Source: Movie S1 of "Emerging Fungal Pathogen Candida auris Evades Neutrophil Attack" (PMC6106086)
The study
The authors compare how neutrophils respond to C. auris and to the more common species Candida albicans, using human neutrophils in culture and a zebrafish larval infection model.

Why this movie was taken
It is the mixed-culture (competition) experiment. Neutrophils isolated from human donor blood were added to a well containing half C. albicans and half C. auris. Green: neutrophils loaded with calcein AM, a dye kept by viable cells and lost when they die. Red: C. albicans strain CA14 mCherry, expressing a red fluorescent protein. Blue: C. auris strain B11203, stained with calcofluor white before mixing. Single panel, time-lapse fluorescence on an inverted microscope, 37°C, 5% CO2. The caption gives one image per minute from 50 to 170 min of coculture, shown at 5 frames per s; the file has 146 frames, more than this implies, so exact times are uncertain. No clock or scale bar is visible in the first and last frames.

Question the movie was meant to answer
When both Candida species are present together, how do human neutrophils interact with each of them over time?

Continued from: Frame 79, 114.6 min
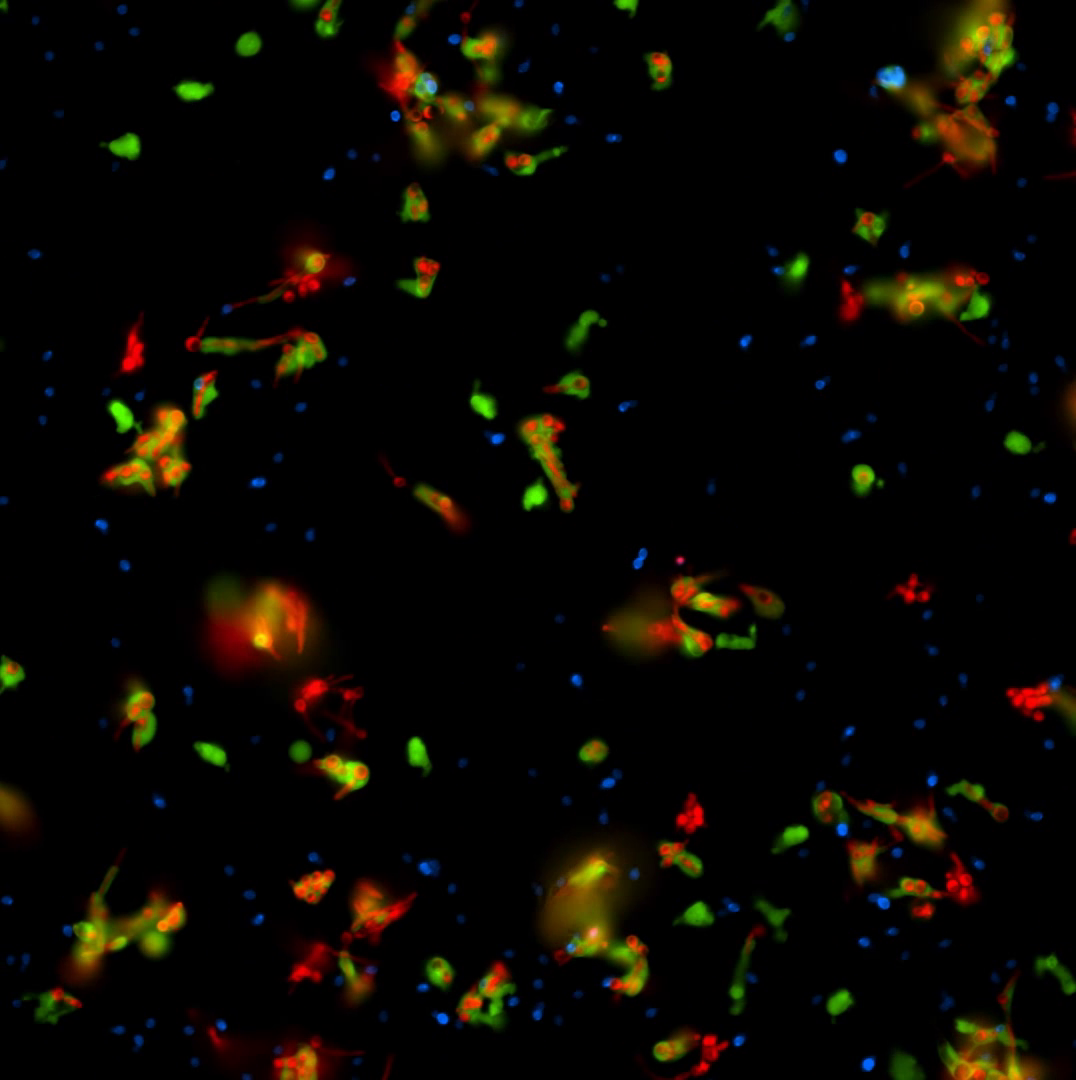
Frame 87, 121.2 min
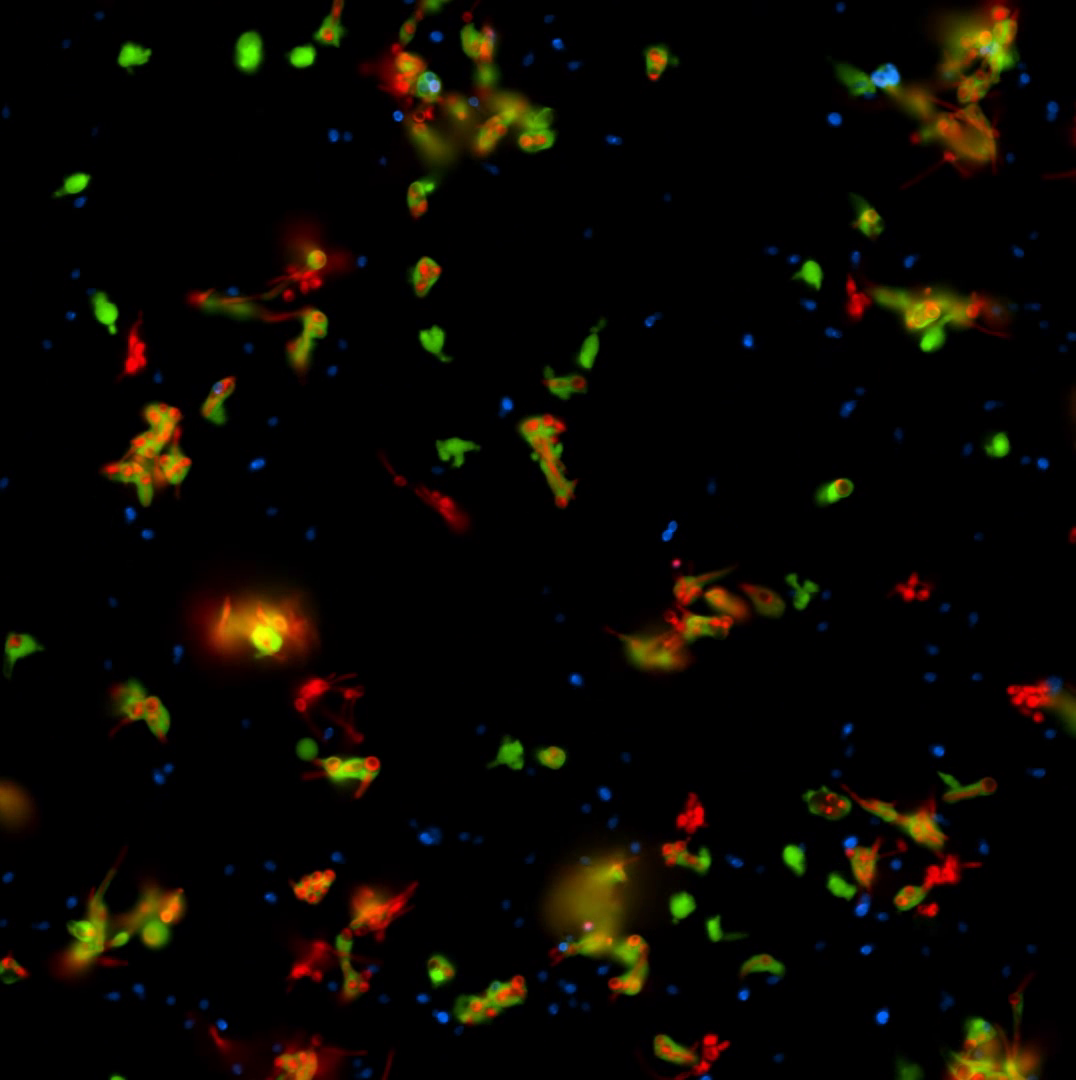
Death on C. albicans filaments and fresh recruitment are running side by side. The neutrophil stretched along filament-bearing yeasts left of mid-field keeps its calcein until about 118 minutes and loses it within a minute, the fungi unmoved. It held few yeasts rather than a full load, so a large meal is not required for this outcome. This again suggests lysis in place, by hyphal damage or the cell's own lytic response. A searcher nearby crawls up to the raised C. albicans clump, elongates beside it, and by the end overlies it, probably mounting the fungi. The clump had settled first, so the searcher did not cause that.

Attachment remains reversible. The free neutrophil that had stayed at the mid-field cluster's edge crawls away, while that cluster's tipped arm drops back toward focus.

Two searchers converge beside a C. auris, one having left a C. albicans column, then separate without taking the yeast. Another reaches the large C. auris aggregate beside the upper-right clump; so far that shows contact, not uptake. The dual-carrying neutrophil moves with its C. auris still aboard, the persistent exception.

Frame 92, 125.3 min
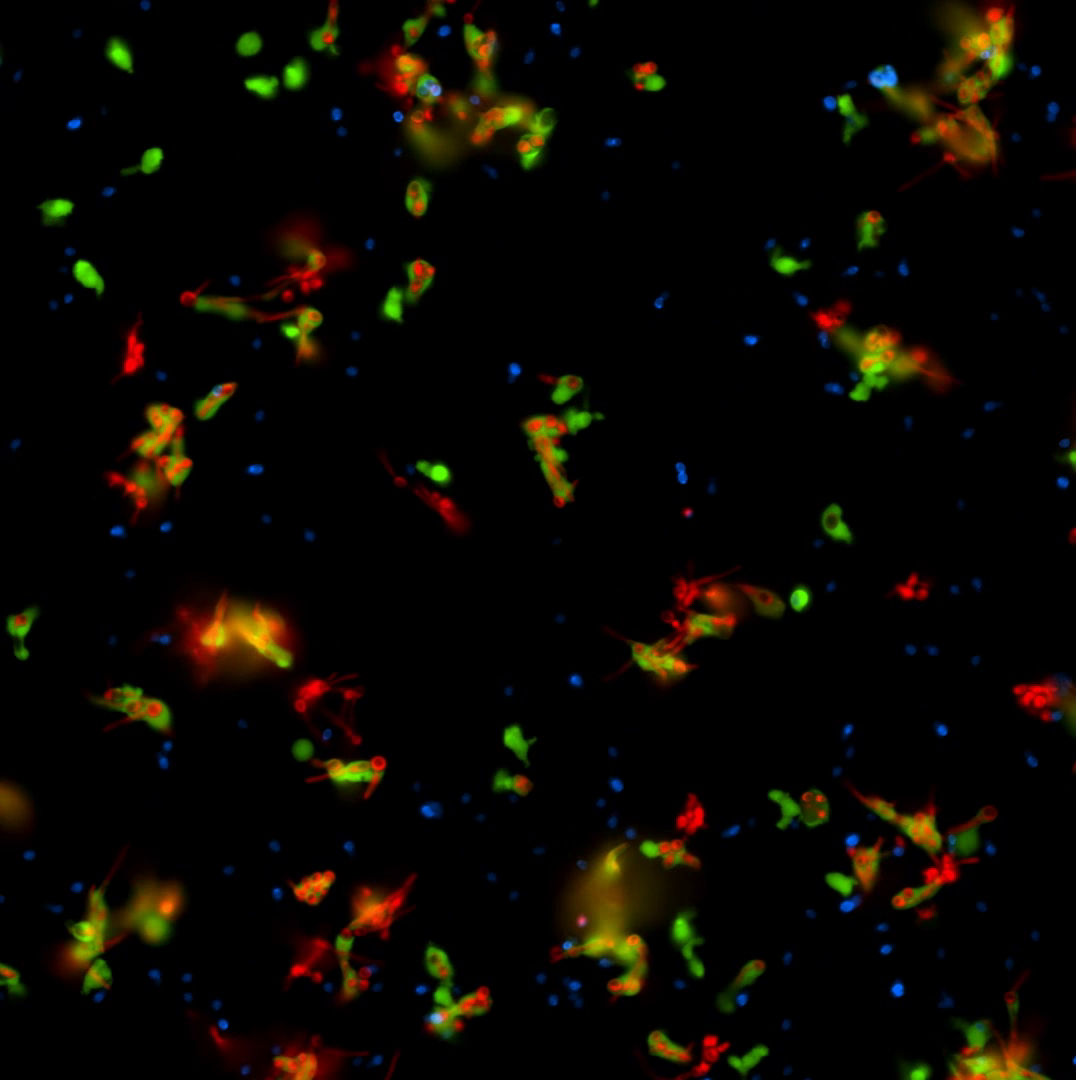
C. albicans-filled neutrophils die in two groups within the same minute, while a neighbour that never committed survives. In the filamentous group right of mid-field, the uppermost loaded cell keeps its calcein at 122 minutes and loses it by 122.8, exposing its fungi in place. The loaded cell beside it tips out of focus at that moment and returns with little calcein, so it probably died too. In the left-hand cluster, the lowest loaded cell is calcein-positive at 122 and its yeasts are nearly bare by about 123. Lysis remains the likely explanation; the shared timing could be coincidence.

The free neutrophil beside the dying cells stops extending branches and rounds up within about a minute, with a faint calcofluor-like core. It may have taken up a C. auris, but overlap is not excluded. Near the foot of the field, C. albicans carriers shift over another C. auris, so this could also be contact only. By contrast, the neutrophil at the large C. auris aggregate crawls off with the aggregate intact: contact without uptake. The dual-carrying cell keeps its C. auris.

C. albicans still recruits: one searcher joins the mid-field column and another reaches the exposed filaments. A carrier swings its protruding lobe past its single yeast, again repolarizing with cargo aboard.

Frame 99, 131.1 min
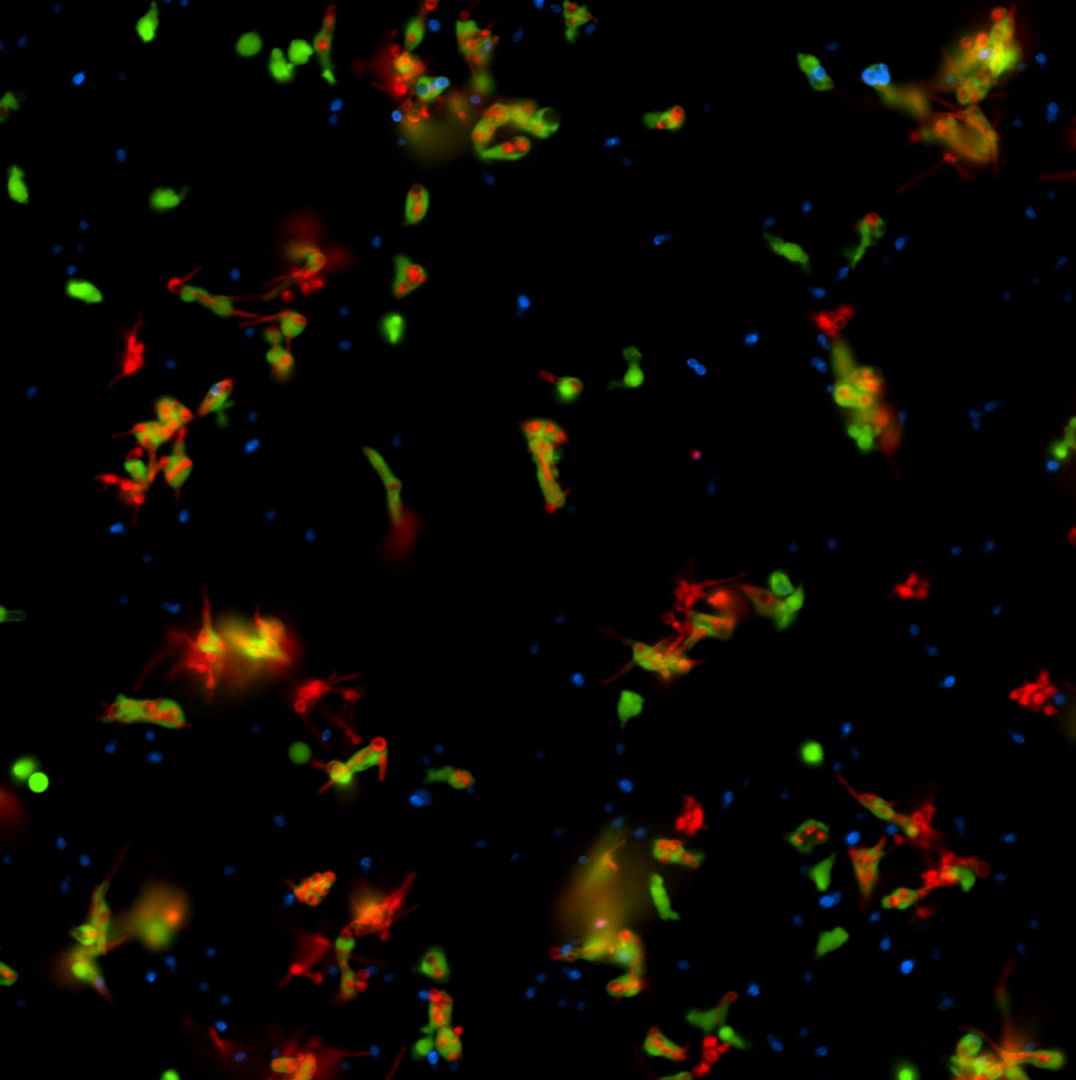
C. auris uptake now looks less exceptional, though still uncommon. The neutrophil that had left the large C. auris aggregate moves off with a calcofluor-positive yeast within its outline, the aggregate itself intact. Holding the yeast while moving makes engulfment or firm binding likelier than overlap; a single yeast may simply be easier to enclose. The rounded neutrophil near mid-field also keeps its faint core, supporting capture without proving it.

That rounded neutrophil presses against the loaded end of the filamentous C. albicans group, where another crawls in by about 129 minutes. A third advances and stops short. The exposed filaments left of mid-field gain a neutrophil stretched along one end, while the other end tips out of focus, probably pulled by that cell. Recruitment stays reversible: the searcher that joined the mid-field column crawls away.

One loaded cell in the lower-right group has lost most of its calcein, exposing its C. albicans, another probable lysis. The dual-carrying neutrophil retains its C. auris.

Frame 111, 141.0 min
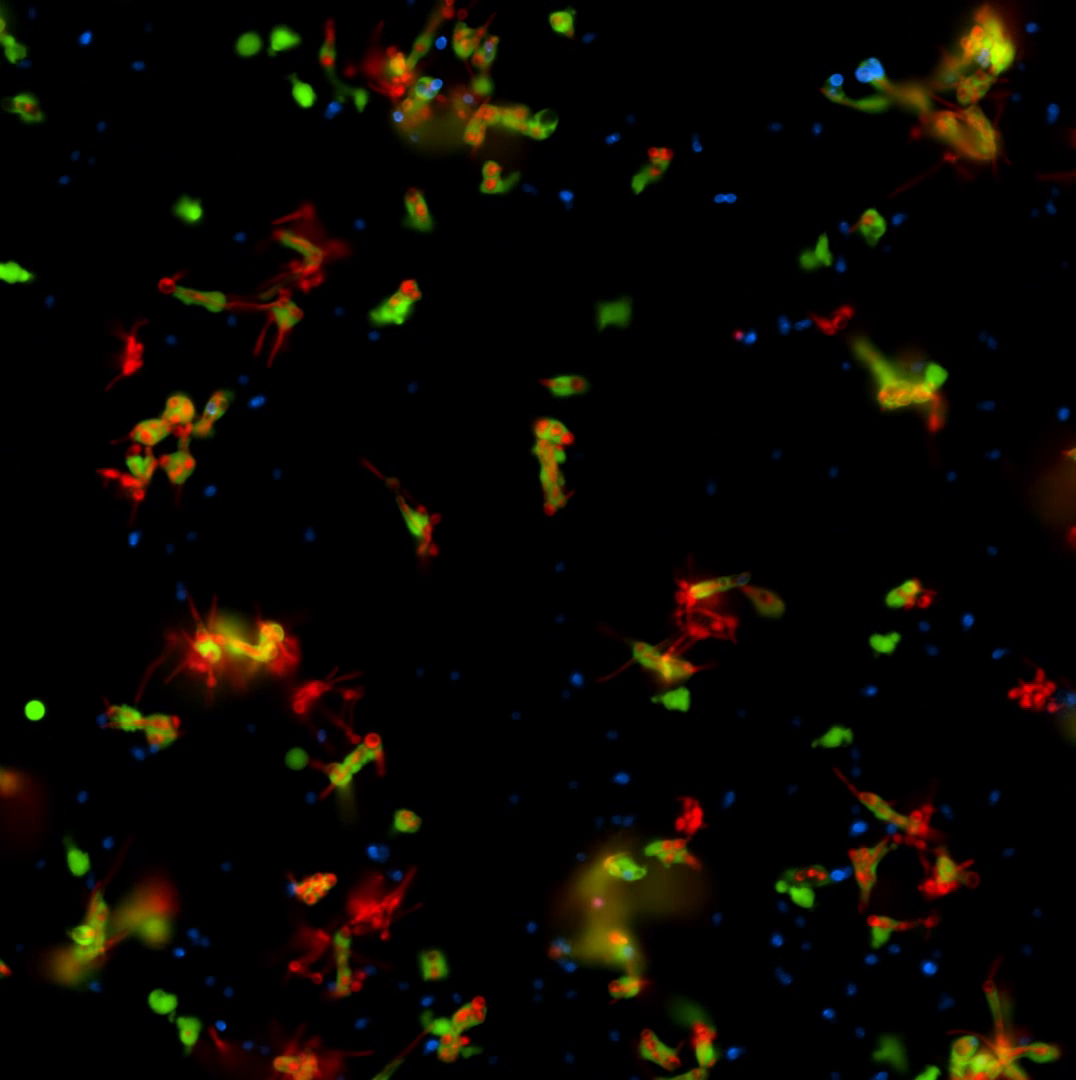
A neutrophil switches C. albicans targets, returning to fungi that an earlier death had exposed. It already carries a dim mCherry-positive yeast. It leaves the filamentous group right of mid-field by about 134 minutes, crawls to a compact C. albicans cluster left bare when its own neutrophil lost calcein near 107 minutes, touches it by 138 and then spreads over one side. A second free neutrophil arrives just behind and stops short, so attraction by fungal products or by the first neutrophil both remain possible.

The neutrophil it left behind, the one with the faint calcofluor core, climbs onto the filaments and stretches along them with faint calcofluor still at its rear. That is consistent with captured or bound C. auris and shows that such cargo does not stop engagement of C. albicans.

Deaths are frequent again: at least four loaded cells lose calcein between about 135 and 140 minutes, at lower left, in the lower filamentous group, at upper left and beneath the climbing neutrophil, their fungi left in place.

The single-yeast carrier near the upper-right C. auris aggregate returns to it, stretches alongside and still holds its yeast, while the aggregate stays intact; large size may limit uptake. The original dual carrier keeps its C. auris too, but most C. auris remain free.

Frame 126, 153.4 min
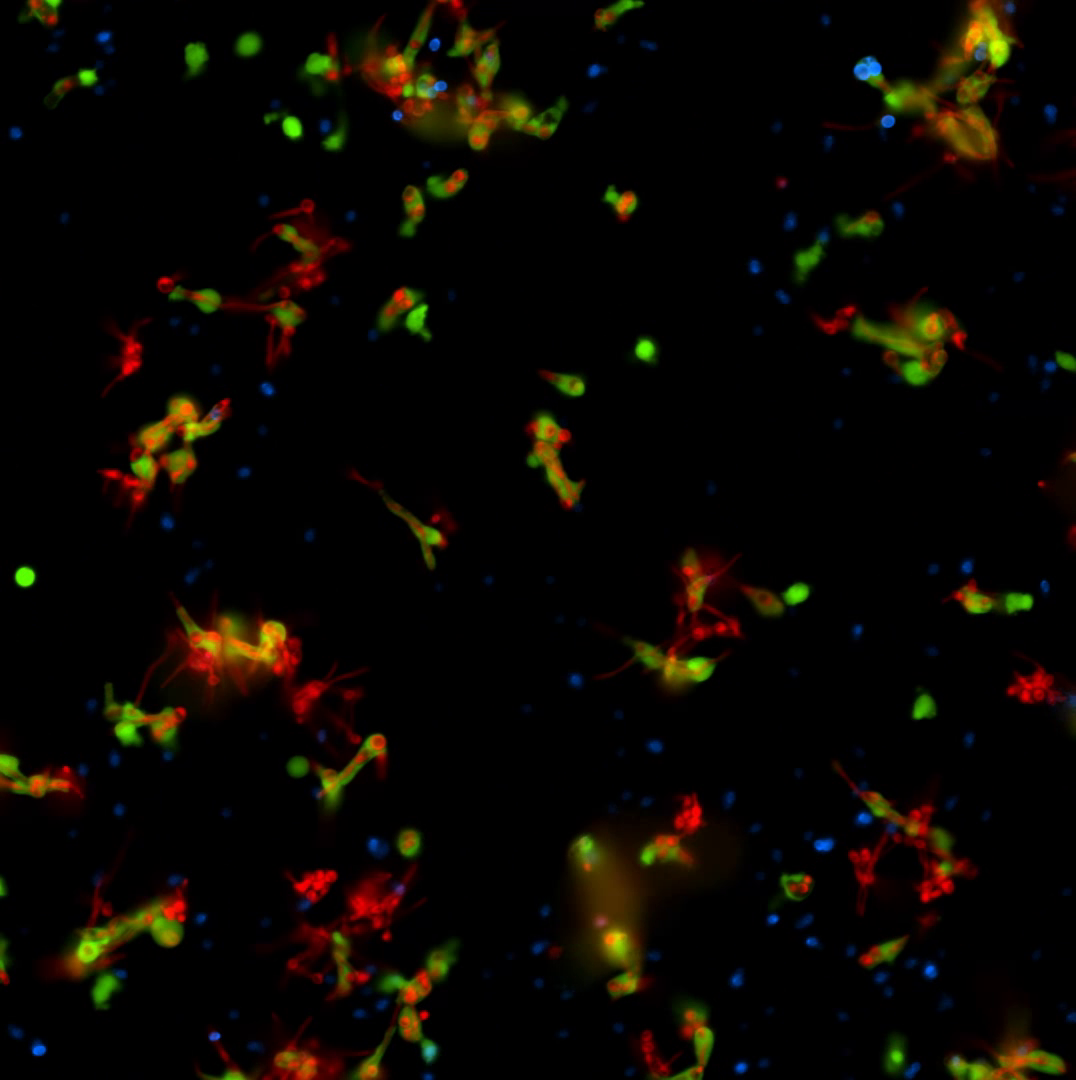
Crowding around C. albicans now leads on to enclosure. In the pair at right, the neutrophil that had spread over the compact cluster now has yeasts within its outline, probably engulfed, though it arrived with one already. The follower that had stopped short crawls round and settles against this neutrophil rather than on exposed fungus, leaving an adjacent C. auris free; this fits neutrophil-derived attraction, without excluding fungal cues. Another free neutrophil reaches the lower arm of the filamentous group right of mid-field by about 145 minutes and stays.

Lysis probably continues: at least four loaded neutrophils lose calcein between 141 and 148 minutes, in the lower-right group, at lower left and near the foot of the field. One of them had held a tight pack of yeasts, almost unchanged in outline, since the first frames. Their C. albicans stay in place, while searchers remain viable.

Evidence for C. auris capture weakens. The faint calcofluor spot I placed inside the neutrophil on those filaments separates from its calcein-filled body and stays on the C. albicans filament, so it may have been only attached or overlapping. Beside the upper-right aggregate, a C. auris yeast sits at a neutrophil's edge; if this is the carrier's yeast, it was bound rather than engulfed. The original dual carrier still holds its C. auris, now near its end.

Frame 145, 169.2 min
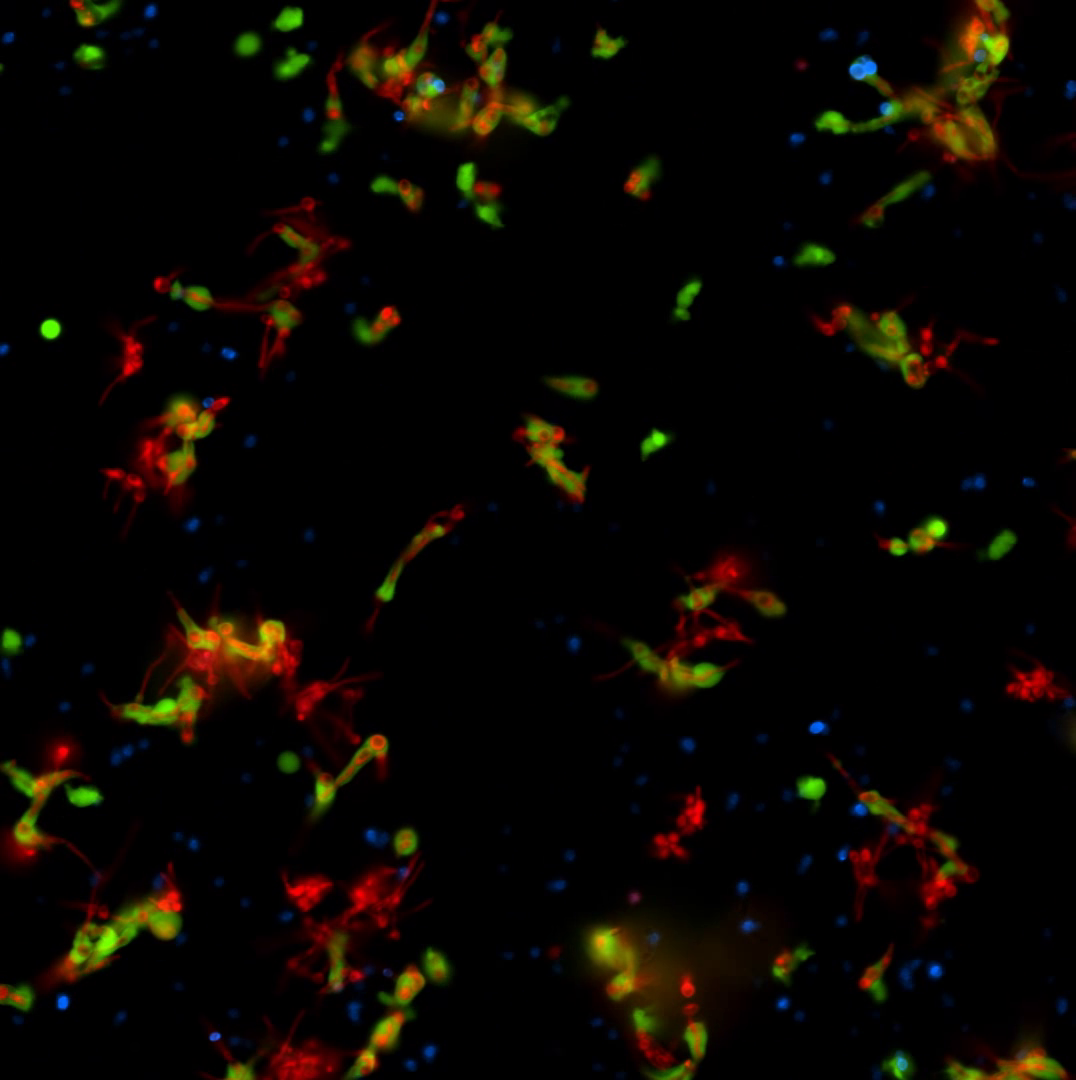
C. albicans-packed neutrophils keep dying where they sit. Near the foot of the field, a loaded cell is calcein-positive at 158.4 minutes and blank by 159.2, its yeasts left bare. The left-hand cluster loses calcein over part of its mass between about 157 and 159 minutes, exposing fungi with filaments, and a small C. albicans group in lower mid-field fades more gradually. Lysis remains the likeliest reading, and survivors have not covered these fungi by the end.

Living neutrophils still exert force. The one stretched along a filament at mid-field pivots it through a wide angle, probably by traction. At right, the C. albicans-bearing pair drifts up-field and gains a neutrophil, while another touches it at about 164 minutes and leaves.

A searcher passes a C. albicans carrier, then crawls among several C. auris without gathering them. C. auris in the upper clump keeps a calcein rim. The long-held C. auris of the dual carrier, however, now lies beyond the calcein, against an exposed C. albicans filament, so it may have been bound to that fungus or to the cell surface rather than engulfed. Most C. auris stay free: species preference has held throughout, while C. albicans has been costly to engage.

